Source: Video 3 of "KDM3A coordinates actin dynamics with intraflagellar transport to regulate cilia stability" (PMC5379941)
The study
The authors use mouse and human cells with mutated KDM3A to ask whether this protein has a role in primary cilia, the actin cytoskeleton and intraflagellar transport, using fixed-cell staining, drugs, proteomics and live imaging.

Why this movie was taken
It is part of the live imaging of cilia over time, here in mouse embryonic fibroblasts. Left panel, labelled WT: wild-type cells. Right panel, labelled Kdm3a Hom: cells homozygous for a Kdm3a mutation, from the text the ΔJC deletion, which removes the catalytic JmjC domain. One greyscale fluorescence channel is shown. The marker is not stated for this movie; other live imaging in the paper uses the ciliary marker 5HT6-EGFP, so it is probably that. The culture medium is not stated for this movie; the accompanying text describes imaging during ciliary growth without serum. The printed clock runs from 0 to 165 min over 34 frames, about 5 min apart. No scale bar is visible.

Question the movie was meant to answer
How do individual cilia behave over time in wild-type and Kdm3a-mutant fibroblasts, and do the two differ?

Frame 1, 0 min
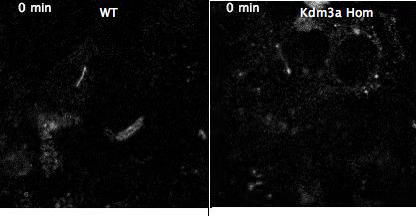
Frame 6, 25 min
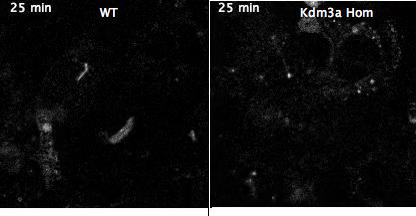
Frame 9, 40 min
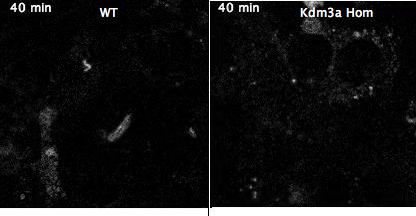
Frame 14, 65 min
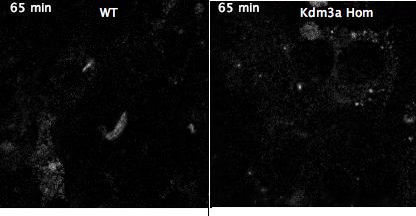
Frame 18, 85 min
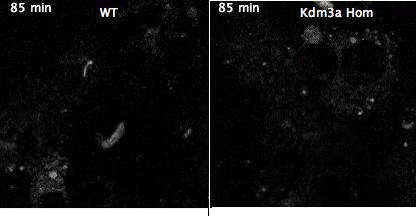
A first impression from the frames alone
A primary cilium kinks into a multi-bend zigzag, holds it for several frames, then unfolds. The rod hooks at one end by 25 min, becomes an S at 35 min, and stays a compact zigzag until about 50 min. It is a comma at 55 min and a tapered rod by 65 min. Several sharp bends in one short axoneme, held for about 15 min, differ from a single passive sweep. Brownian or fluid bending should not be held this long. Axial compression in a membrane pocket or under a cell edge could buckle it. Actin-driven force in or around the cilium could also do so, since other work describes actin-dependent bending and twisting of primary cilia. The cause is inferred; the folding and recovery are visible.

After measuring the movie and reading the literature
A normal cell's primary cilium folds, then straightens
In one wild-type mouse cell the label on a nearly straight primary cilium crumpled into an S and then a compact zigzag for about 15 minutes, kept rearranging, and was a rod of about its former length by 90 minutes; what bent it is unknown.

What is not testable comes first. This is one cilium, one event, in the only wild-type fibroblast movie. There is no axoneme, actin or cell-edge marker and no 3D stack, so neither a bent axoneme nor a cause can be shown.

What is seen is clear by eye. A nearly straight rod bends by 25 min, is an S at 35 min and a zigzag at 40-50 min, then a blob with a tail. Its long axis falls from about 25 to 9-13 pixels and is 25 again at 90 min. Mean label intensity at 35-50 min is within 1.4% of the start, without saturation, which favours rearrangement of the same object over shrinkage.

How many bends is less secure than first reported. Fits give two opposite bends of roughly 70-115 degrees at 35 and 40 min, and strong support for additional bends at 50 min; 45 min is ambiguous. Fit improvement alone is not decisive, because single-bend frames improve as much over a line and the model adds a false tip fold to straight rods. Fitted contour is also 12-27% short, which leaves room for curvature in depth. Signal is about 18% lower at 55-85 min.

Two corrections apply. The zigzag lasts three frames but its arrangement changes in each, so it is not held. Recovery takes until 90 min, with a second hook at 75-85 min.

The supplement gives the label as ARL13B-mKATE2, membrane-associated, so wrinkled membrane is a live rival beside a 3D coil. Field-wide distortion is unlikely, as a large neighbour keeps its length. Thermal bending is improbable from published rigidity, an inference that assumes an intact axoneme. Compression and actomyosin remain guesses.

None of the 4 other movies shows the same compact fold. Simpler changing bends appear in the displayed KDM3A-null RPE1 cilia, briefly in one of three wild-type close-ups, and in one wild-type RPE1 cilium of Video 4. Figures 8A and S3 contain hooked or angular cilia without comment. The text cites this movie only for mutant instability.

The nearest opened work reports hinged or kinked cilia with slow recovery under flow. What is left as new is a single example of alternating bends lasting minutes without stated flow, and regained length. It is a new case of a known flexibility, not a general property of wild-type cilia.

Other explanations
(a) Smooth 3D curve or helix in projection: about 20%. For: contour 12-27% short in the fold, 0.75 NA dry lens, z handling unstated for this movie. Against: limbs of 3.5-7 px with opposite turns. A tilted straight rod is excluded by geometry. (b) Wrinkled, vesiculated or overextended membrane, axoneme unbent or absent: about 15%. For: membrane-associated overexpressed label, 55-min blob, bright bulb at one end. Against: label conserved, rod regained. (c) Thermal or medium-flow motion alone: about 3%. Against: stiffness (inferred); the one measurable neighbouring object turns slowly and does not deform, but it is not a cilium control for flow. (d) Noise, repeated frame or scan distortion: about 2%. (e) Tip excision or resorption: not favoured, as length returns by 90 min, but the 18% dip at 55-85 min means small material loss or focus change is not excluded.

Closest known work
Nearest opened: PMC3555858 (abstract read in full): 3D confocal of primary cilia under flow shows smooth, rigid-body and 'hinged or kinked' deflection, with slow or altered recovery. Same: kinking and recovery. Differs: applied flow, 3 Hz imaging; it does not describe alternating bends over minutes. PMC7105448 (passages): ciliary stiffness and actomyosin-driven basal-body fluctuation; small-strain only; cites Battle et al. 2015, not found in a check and not opened. PMC12324684 (passages): bending and decapitation in CCDC66-depleted cilia; mutant, ends in loss. PMC6699714 (passages): whole-cilium shedding; no folding passage returned. PMC8789910, PMC6219037 (abstract openings only): fission or tip excision. Actin-driven twisting of primary cilia is remembered but was not retrieved, so it is an unchecked lead that could lower novelty. Left as new: one example of alternating bends lasting minutes without stated flow, with length regained.

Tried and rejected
Skeleton length merges folded limbs. Five-segment fit doubles back on the bright end and its R2 gain is as high in single-bend frames, so it is not evidence for several bends by itself. Free-segment bend-number comparison secures opposite bends at 35 and 40 min and extra bends at 50 min, is ambiguous at 45 min, and overfits rods. Alignment correlation was uninformative. Right-edge rod control failed segmentation. Phase correlation mixed object motion and drift. The earlier statement that neighbouring cilia show no simultaneous deflection is withdrawn: it was not measured.

